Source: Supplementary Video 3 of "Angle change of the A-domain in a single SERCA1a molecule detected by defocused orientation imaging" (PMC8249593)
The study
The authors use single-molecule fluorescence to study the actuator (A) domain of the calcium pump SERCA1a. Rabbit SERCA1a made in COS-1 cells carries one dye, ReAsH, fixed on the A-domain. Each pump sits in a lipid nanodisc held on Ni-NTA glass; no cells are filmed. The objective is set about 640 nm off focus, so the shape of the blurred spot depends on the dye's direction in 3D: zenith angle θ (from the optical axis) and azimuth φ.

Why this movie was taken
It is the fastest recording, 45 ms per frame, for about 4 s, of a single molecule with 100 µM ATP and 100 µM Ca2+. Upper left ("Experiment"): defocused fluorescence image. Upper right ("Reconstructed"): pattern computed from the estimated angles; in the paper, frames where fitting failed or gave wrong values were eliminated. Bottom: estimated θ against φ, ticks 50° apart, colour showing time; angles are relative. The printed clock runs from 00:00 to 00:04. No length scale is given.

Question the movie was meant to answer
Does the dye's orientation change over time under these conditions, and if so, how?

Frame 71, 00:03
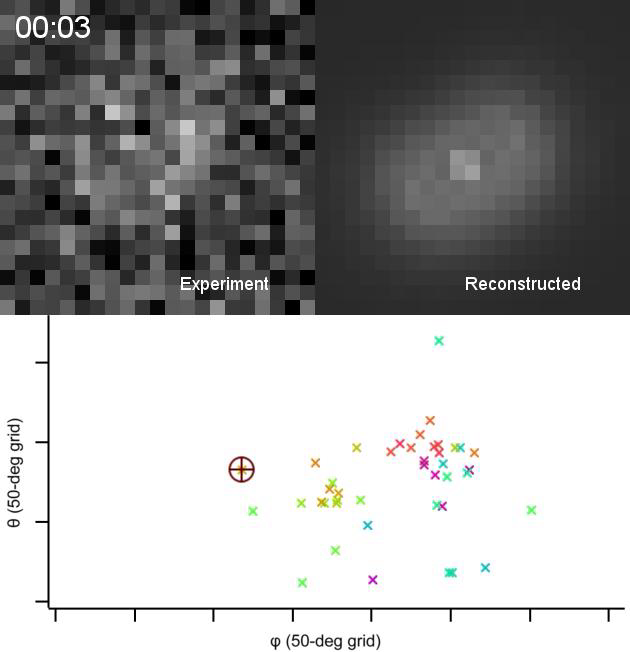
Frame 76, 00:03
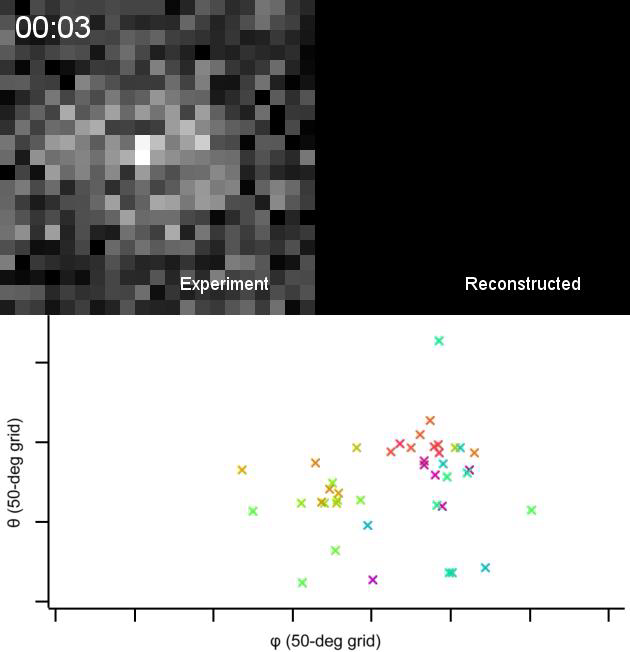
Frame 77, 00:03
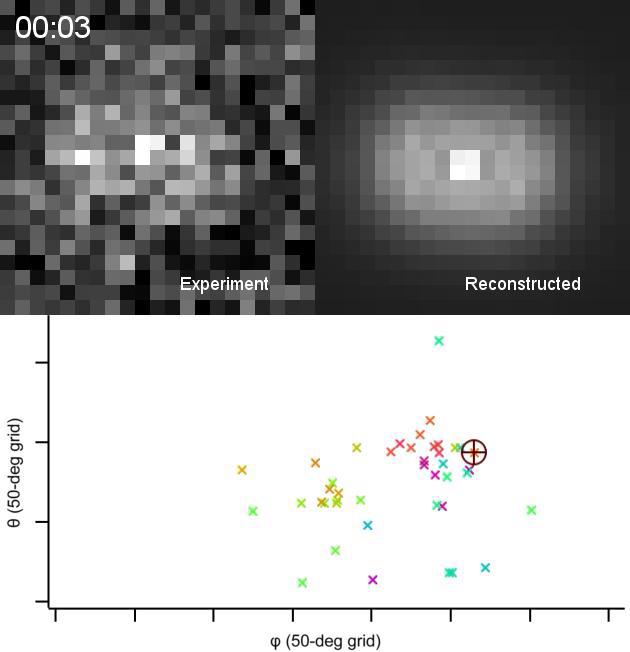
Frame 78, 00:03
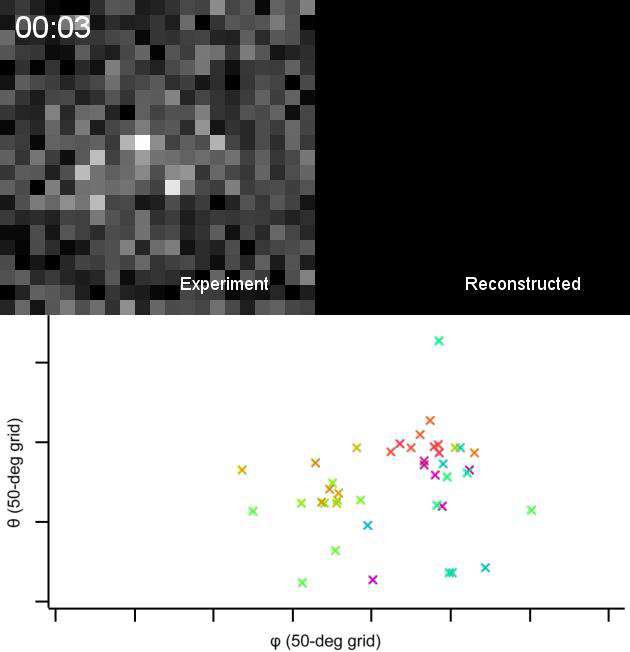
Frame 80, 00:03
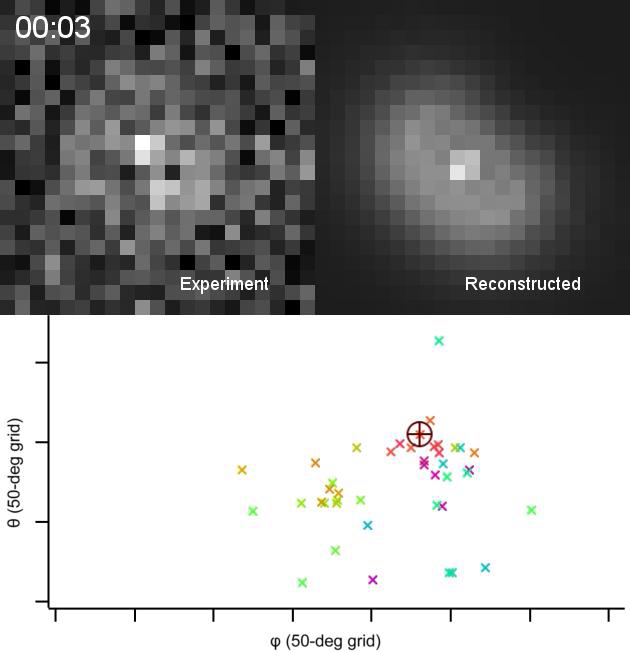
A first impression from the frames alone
One lasting return turn of the A-domain dye, caught with the dye lit and complete within one or two 45 ms exposures. Seen: four consecutive accepted angles in the lower-φ pose with an upright off-centre arc (73 and 75 are in the sheets). A bright unfitted exposure (76) follows, with signal on both sides of the centre. Frame 77, the brightest exposure, is about 100° higher in φ, and later angles stay in the higher-φ group (80, 83, 85). The raw pattern changes without the fit, so this is the best evidence in the record for a switch between two preferred directions. Known: crystal structures show a large A-domain rotation between E1P and E2P. Inference: the switch is a reversible A-domain swing. Nanodisc rotation is not excluded, and the enzyme state is unknown.

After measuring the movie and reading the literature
Pump dye snaps back to its other pose
In one working calcium pump, the blur of a single dye changes direction between two consecutive 45 ms pictures and stays changed until the dye goes dark about half a second later, a switch the authors already plot and read as the pump's actuator domain swinging back.

The calcium pump SERCA works by swinging its actuator domain. Here one dye on that domain is filmed out of focus so that its blur reveals its direction. The first reader proposed that around frames 75-77 the dye makes one lasting return turn while lit.

What could not be tested comes first. No scaffold dye and no control movie exist, so the cause of the turn and the enzyme's state are inferred; the still controls are known only from text and legends.

The turn itself is there: one return in one molecule. I measured the blur's long axis in native pixels without the authors' fit. It is near vertical in 4 of 4 frames 72-75, near horizontal in 76-77 and diagonal in 8 of 8 frames 79-86; first against last group p = 0.002. A template fit including unfitted frames places the change between 75 and 76, and two orientations beat one by 83 log units. The authors' own patterns agree: the earlier pose loses by 26 and 33 units on 76 and 77. Brightness is steady. The same raw check shows the axis following the plotted angle in 2 of 2 other movies.

Two corrections. The lasting change is about 60° in φ (65° as a 3D axis); only frame 77 is near 100° away. And the dye leaves its old pose within one frame step but settles only at frame 79.

The best reading is an A-domain swing, because the angle is near the paper's 67 ± 12° between ligand-stabilised states and the text reports stillness with thapsigargin or almost no ATP. A loose nanodisc, a flipping dye or a second dye cannot be excluded for one selected molecule; the spot also sits about half to one pixel apart in the two poses, which may be model mismatch.

None of this is new. Figure 5h plots this switch from this movie, and the paper says the dye stays in State 2 for hundreds of milliseconds, then goes back to State 1, read as E1P'Ca2 returning to E1PCa2.

One lead is left. Frames 76-78 lie beyond the settled pose by more than simulated noise gives. But frame 77's angle falls inside the range of the earlier State 1 dwell, some frames there match the same pattern, and the permutation test is weak. Ordinary wandering in State 1 is as good a reading, so I give an overshoot 15%. Aligning raw frames, eliminated ones included, on every return of every moving molecule would decide it.

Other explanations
1. Fit noise or wrong match. For: noisy frames, 76 and 78 unfitted. Against: raw pattern changes by tens of log units. About 2%.
2. Angle wrap, (θ,φ) = (180-θ, φ-180), acknowledged in Methods. Against here: the raw axis itself turns about 50°. It does stretch φ elsewhere: in Video 2, φ of 317 or more and low φ look over 100° apart but their raw axes are 24° and 67°. About 1% here.
3. Whole-disc or tether rotation. For: two His-tags, disc angle not controlled (Fig. 2c). Against: thapsigargin σφ about 10° (legend) and the expected size; but movers are a selected minority. About 12%.
4. Dye flipping on its tag, or a change in its dipole. For: inserted tag, blinking dye. Against: controls reported still. About 7%.
5. Two dyes taking turns in one spot. For: in free-shift fits the later pose sits about 0.5-1 pixel right of the earlier one, possibly model mismatch. Against: similar brightness, and spots selected for one bleaching step or matching intensity. About 5%.

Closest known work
PMC8249593 (source, opened): same movie, same switch plotted, same reading. Left over: only that unfitted frame 76 narrows the departure to one frame step.
PMC11977196 (opened, passages): cryo-EM of bacterial [Ca]E2P with a partly rotated A-domain, and a summary of Dyla 2017 single-molecule FRET; same isomerisation, different pump and method.
PMC8501872 (opened, passages): simulations of SERCA E1P-E2P with metastable intermediates in A-domain rotation; no experiment.
Searches showed no other defocused-dipole study of a calcium pump.

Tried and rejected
Blend of the two poses within the switch frame: adding the State 2 pattern to the resting one gains 0.8 and 0.1 units on 76 and 77, so none detected. Third orientation on entry to State 2: frames 53-59 too dim; joint axis 90 ± 11°, which does not favour it. Frames 67, 68, 71 as a separate third state: not retained. Overshoot in Video 2: φ wrap makes plotted landing angles unusable. Bleaching, duplicates and saturation do not explain the change.

